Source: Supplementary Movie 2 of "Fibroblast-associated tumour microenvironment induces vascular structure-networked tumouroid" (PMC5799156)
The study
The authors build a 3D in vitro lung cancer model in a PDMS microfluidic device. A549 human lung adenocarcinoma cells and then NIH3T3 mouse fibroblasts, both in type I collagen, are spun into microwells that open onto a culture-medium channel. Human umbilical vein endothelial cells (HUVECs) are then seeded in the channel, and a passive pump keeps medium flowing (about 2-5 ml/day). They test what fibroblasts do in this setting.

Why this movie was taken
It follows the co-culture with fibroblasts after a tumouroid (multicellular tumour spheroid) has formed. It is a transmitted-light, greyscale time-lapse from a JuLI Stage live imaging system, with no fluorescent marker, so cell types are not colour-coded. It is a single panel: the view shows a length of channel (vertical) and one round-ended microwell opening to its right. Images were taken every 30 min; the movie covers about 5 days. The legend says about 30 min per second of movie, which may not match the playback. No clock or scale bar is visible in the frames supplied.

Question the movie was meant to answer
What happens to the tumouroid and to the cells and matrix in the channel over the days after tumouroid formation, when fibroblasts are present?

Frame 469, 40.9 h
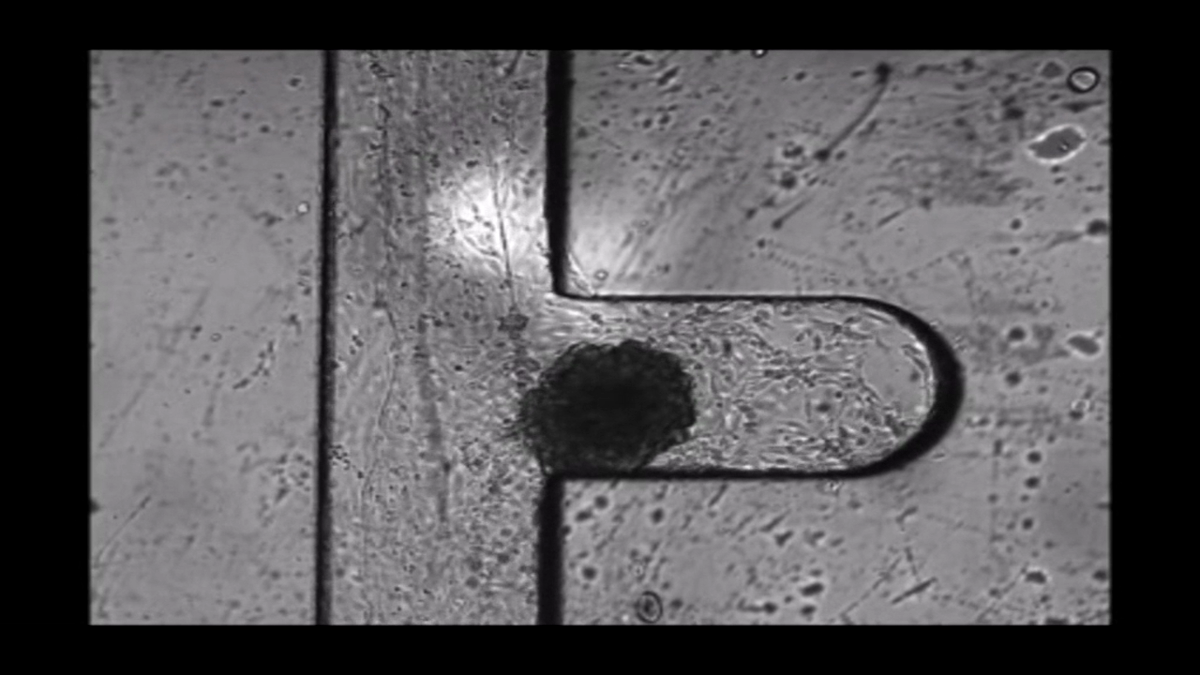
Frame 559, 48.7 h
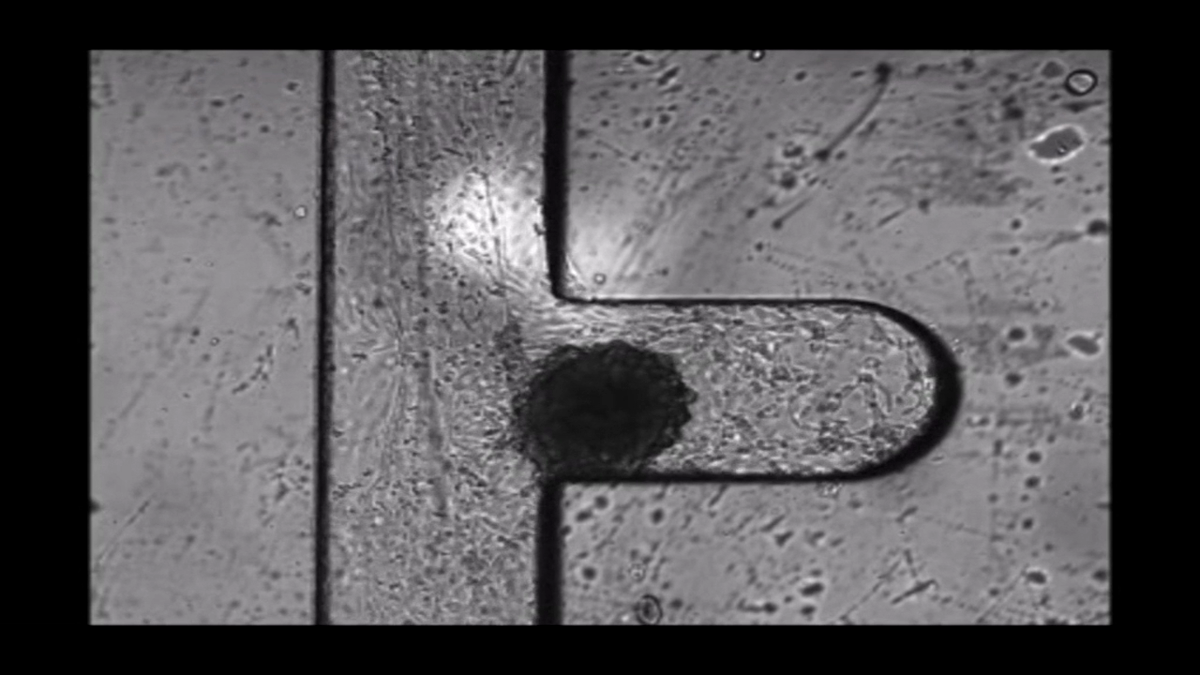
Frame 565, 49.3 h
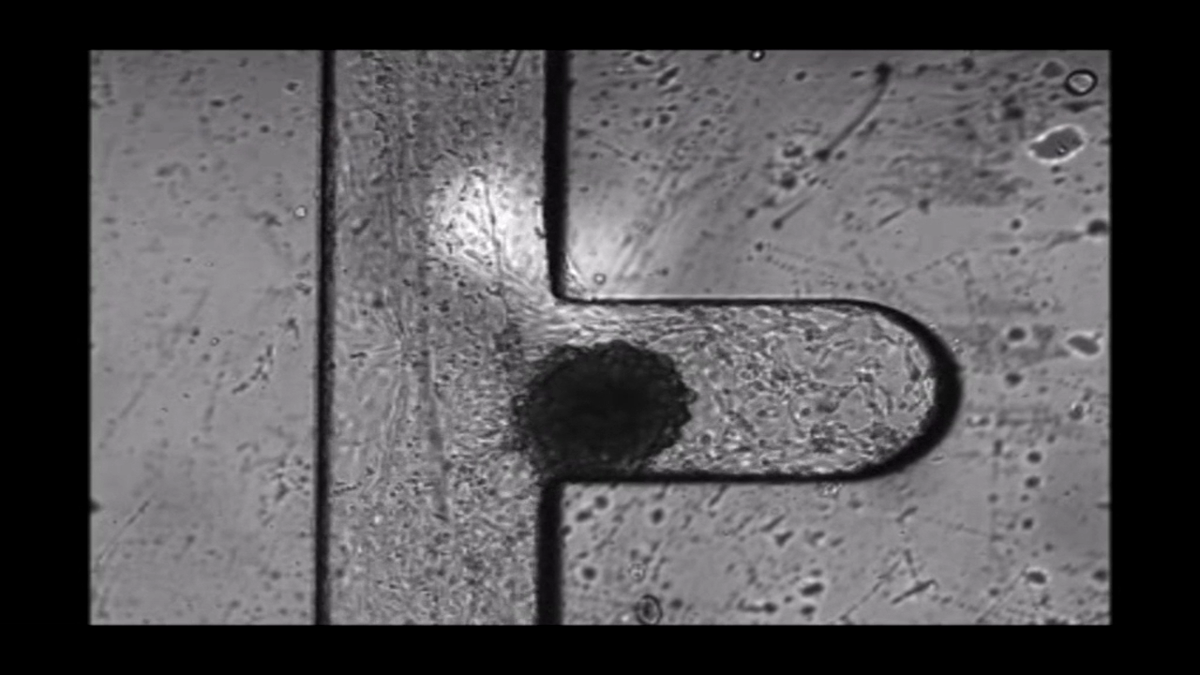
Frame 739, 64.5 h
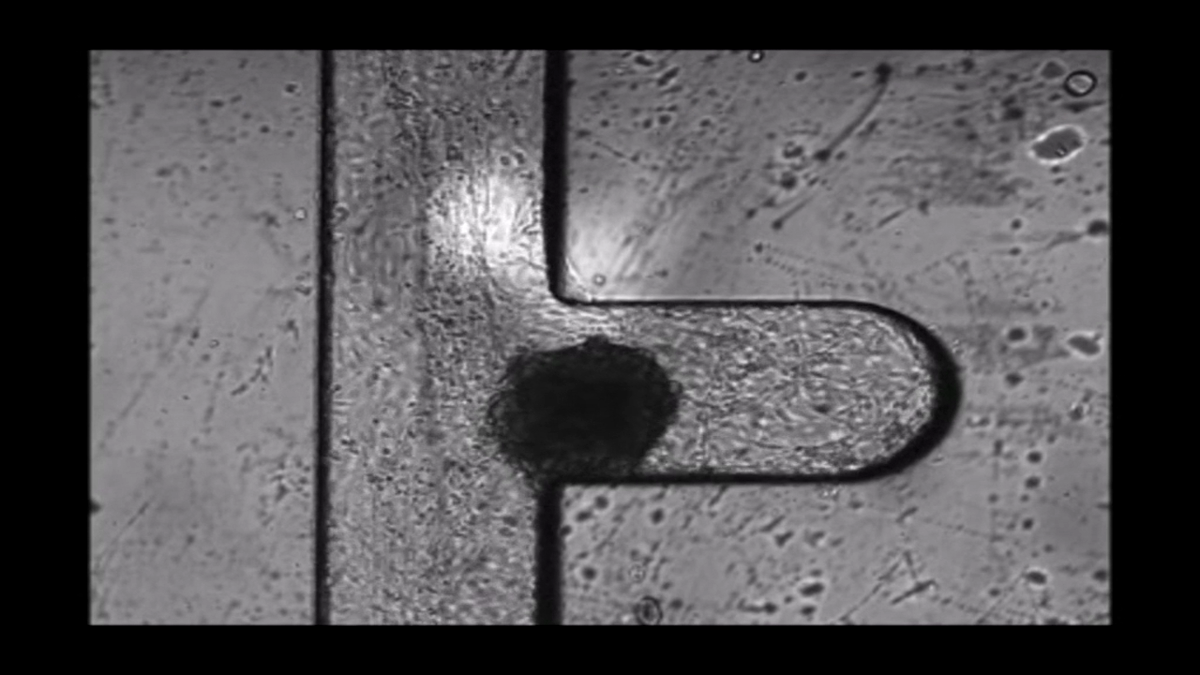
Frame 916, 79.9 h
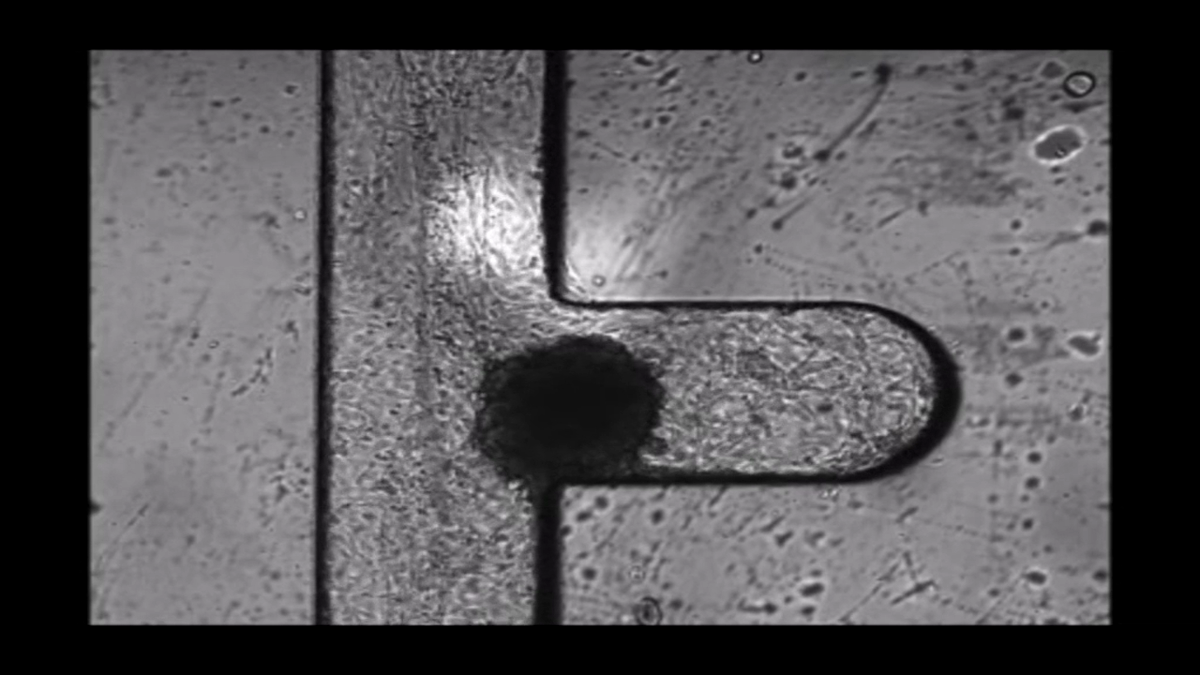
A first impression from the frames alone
The tumouroid leaves the well as a cohesive body while the channel's cell layer narrows into a band, which suggests it is hauled out by the contracting layer. Seen: the tumouroid holds nearly still until about 28 h. Its inner edge then retreats and its channel-facing margin advances for days, over the same period in which the cords on both sides of the channel move toward mid-channel. Cells just behind the tumouroid do not follow it, and no cells clearly disperse from its rim. Established: fibroblasts contract collagen and transmit force over long distances through it. Inference: a contracting cell-and-collagen layer delivers a whole tumour mass into the vessel-like structure, a passive, collective route into a conduit that needs no single-cell invasion. Growth and marginal spreading contribute before 97.5 h but do not explain the retreat of the inner edge.

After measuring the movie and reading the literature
Tumour clump slides out as cell sheet narrows
In the one well filmed, a lab-grown lung tumour clump creeps as one body out of its well into the channel while the cell sheet there draws in to a band; the source paper already reports the exit and the rolling-up of the sheet, and whether the sheet pulls the clump was not tested.

What cannot be shown comes first. The claim that the narrowing cell layer hauls the tumour out needs cords cut, myosin blocked, matrix strain mapped and a no-fibroblast movie. None exists here. The two tests that could be run were order of events and rate correlation; neither settles it.

What is seen, in 1 of 1 tumouroid in one well: a dark ball of cancer cells and fibroblasts at the well mouth slides bodily into the channel. Against the device walls, its inner edge is flat until 28.0 h (27.0-28.5), then retreats at 0.82 px/h; the outer edge advances at 1.19 px/h from 27.5 h. By 119.7 h the inner edge has retreated 66 px and the outer edge advanced 98 px, in a channel 228 px wide. Growth would push the inner edge the other way.

The layer converges too. The right cord moves from 188 to 139 px from the left wall and the left one from 47 to 97 px. At 28-62 h texture flows toward mid-channel above and below the well, so the ball is not merely pushing what lies ahead. A cord meets the ball's corner. Two right-cord fits start at 21 and 26.5 h, before or with the ball.

Several measurements go against hauling. Cord and tumouroid rates do not correlate significantly (0 of 4, p 0.07-0.36). A third cord fit is uninformative. Texture inside the ball drifts outward at 4-10 h while the layer is still. The left half above the well stops converging near 60 h while the ball continues, and the left cord nearer the mouth moves only after about 40 h. The companion movie is the same well earlier: there the mass travels from about 355 to 50 px from the mouth, mostly before a right cord is visible. Outward motion therefore does not need visible narrowing. A splice at 3.9 h also hides an interval after which the ball is larger and its inner edge 31 px deeper, so the still phase is a pause in a longer process.

The source paper already states that fibroblast force contributed to tumouroid migration, that tumouroids migrated into the channel, and that the sheet stretched and rolled up. Fig. 3a appears to show this well with the cords marked. Its authors have the tumouroids pull the sheet. Traction by spheroids and fibroblast-assisted aggregation are established. What remains is late-phase timing in one well and an untested direction of pull. No lumen, or entry into one, is visible here, so 'into a vessel' is too wide. I score it low.

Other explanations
1. Common cause without hauling (about 25%): collagen in and around the tumouroid, anchored at the mouth, keeps contracting while the sheet narrows on its own. For: Movie 1 travel without visible narrowing, early interior drift and non-significant rate correlation. Against: renewed edge motion within hours of right-cord onset; cord attached at the corner.

2. The tumouroids pull and narrow the sheet (about 10%; the authors' direction). For: interior drift precedes layer motion; neighbours out of view could pull. Against: right cord at -200 and left cord at -330 move before the tumouroid edges. A mutual tension is possible.

3. Collective crawling or spreading (about 10%). For: outer edge faster than inner edge, a dark foot along the lower wall, tumouroid faster than the layer ahead. Against: compact rim, layer ahead moving the same way.

4. Pushing from cells filling the well (about 5%). For: the well becomes confluent. Against: narrowing extends far from the well. Not tested by tracking behind the tumouroid.

5. Growth alone: rejected, inner edge retreats.

6. Drift, focus or splice: rejected within 4-97 h because edges are referenced to walls; only the first five PIV drift values were printed, each at most 0.28 px. Positions across 3.9 h and 98 h are not comparable to a few px.

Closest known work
Nearest: PMC5799156, the source (opened). Same: tumouroid migrates into the channel, fibroblast force on collagen contributes, the sheet stretches and rolls up. Left as new: only the timing in one well and the untested idea that the narrowing sheet pulls the tumouroid.

PMC4896628 (opened at passages): spheroids push by growth and pull collagen; laser cuts show tension. Differs: matrix moves toward the spheroid; no carriage into a conduit in the passages read.

PMC6590889 (opened at passages): activated fibroblasts scaffold and speed coalescence of cancer aggregates. Differs: Matrigel, breast cells.

PMC5640679 (abstract only): CAFs pull and stretch basement membrane, so gaps form. Differs: cells pass through gaps.

PMC6478854 (abstract only): contracting fibroblasts deform collagen over hundreds of micrometres. Differs: macrophages migrate in response.

Nine searches of titles and abstracts found no tumouroid hauled by a narrowing endothelial sheet; that is a limited search.

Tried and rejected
Growth alone. Wall drift or focus. Rate correlation as proof of coupling: 0 of 4 significant. Right-cord onset at -300: uninformative. Automatic tracks L-300, L-60 and R-330 locked onto other features and were dropped; L-270 is usable only until it meets the fixed line near 100 px. Movie 1 as an independent repeat: same well, footage overlapping Movie 2's start. Comparing positions across the 3.9 h splice: interval unrecorded.

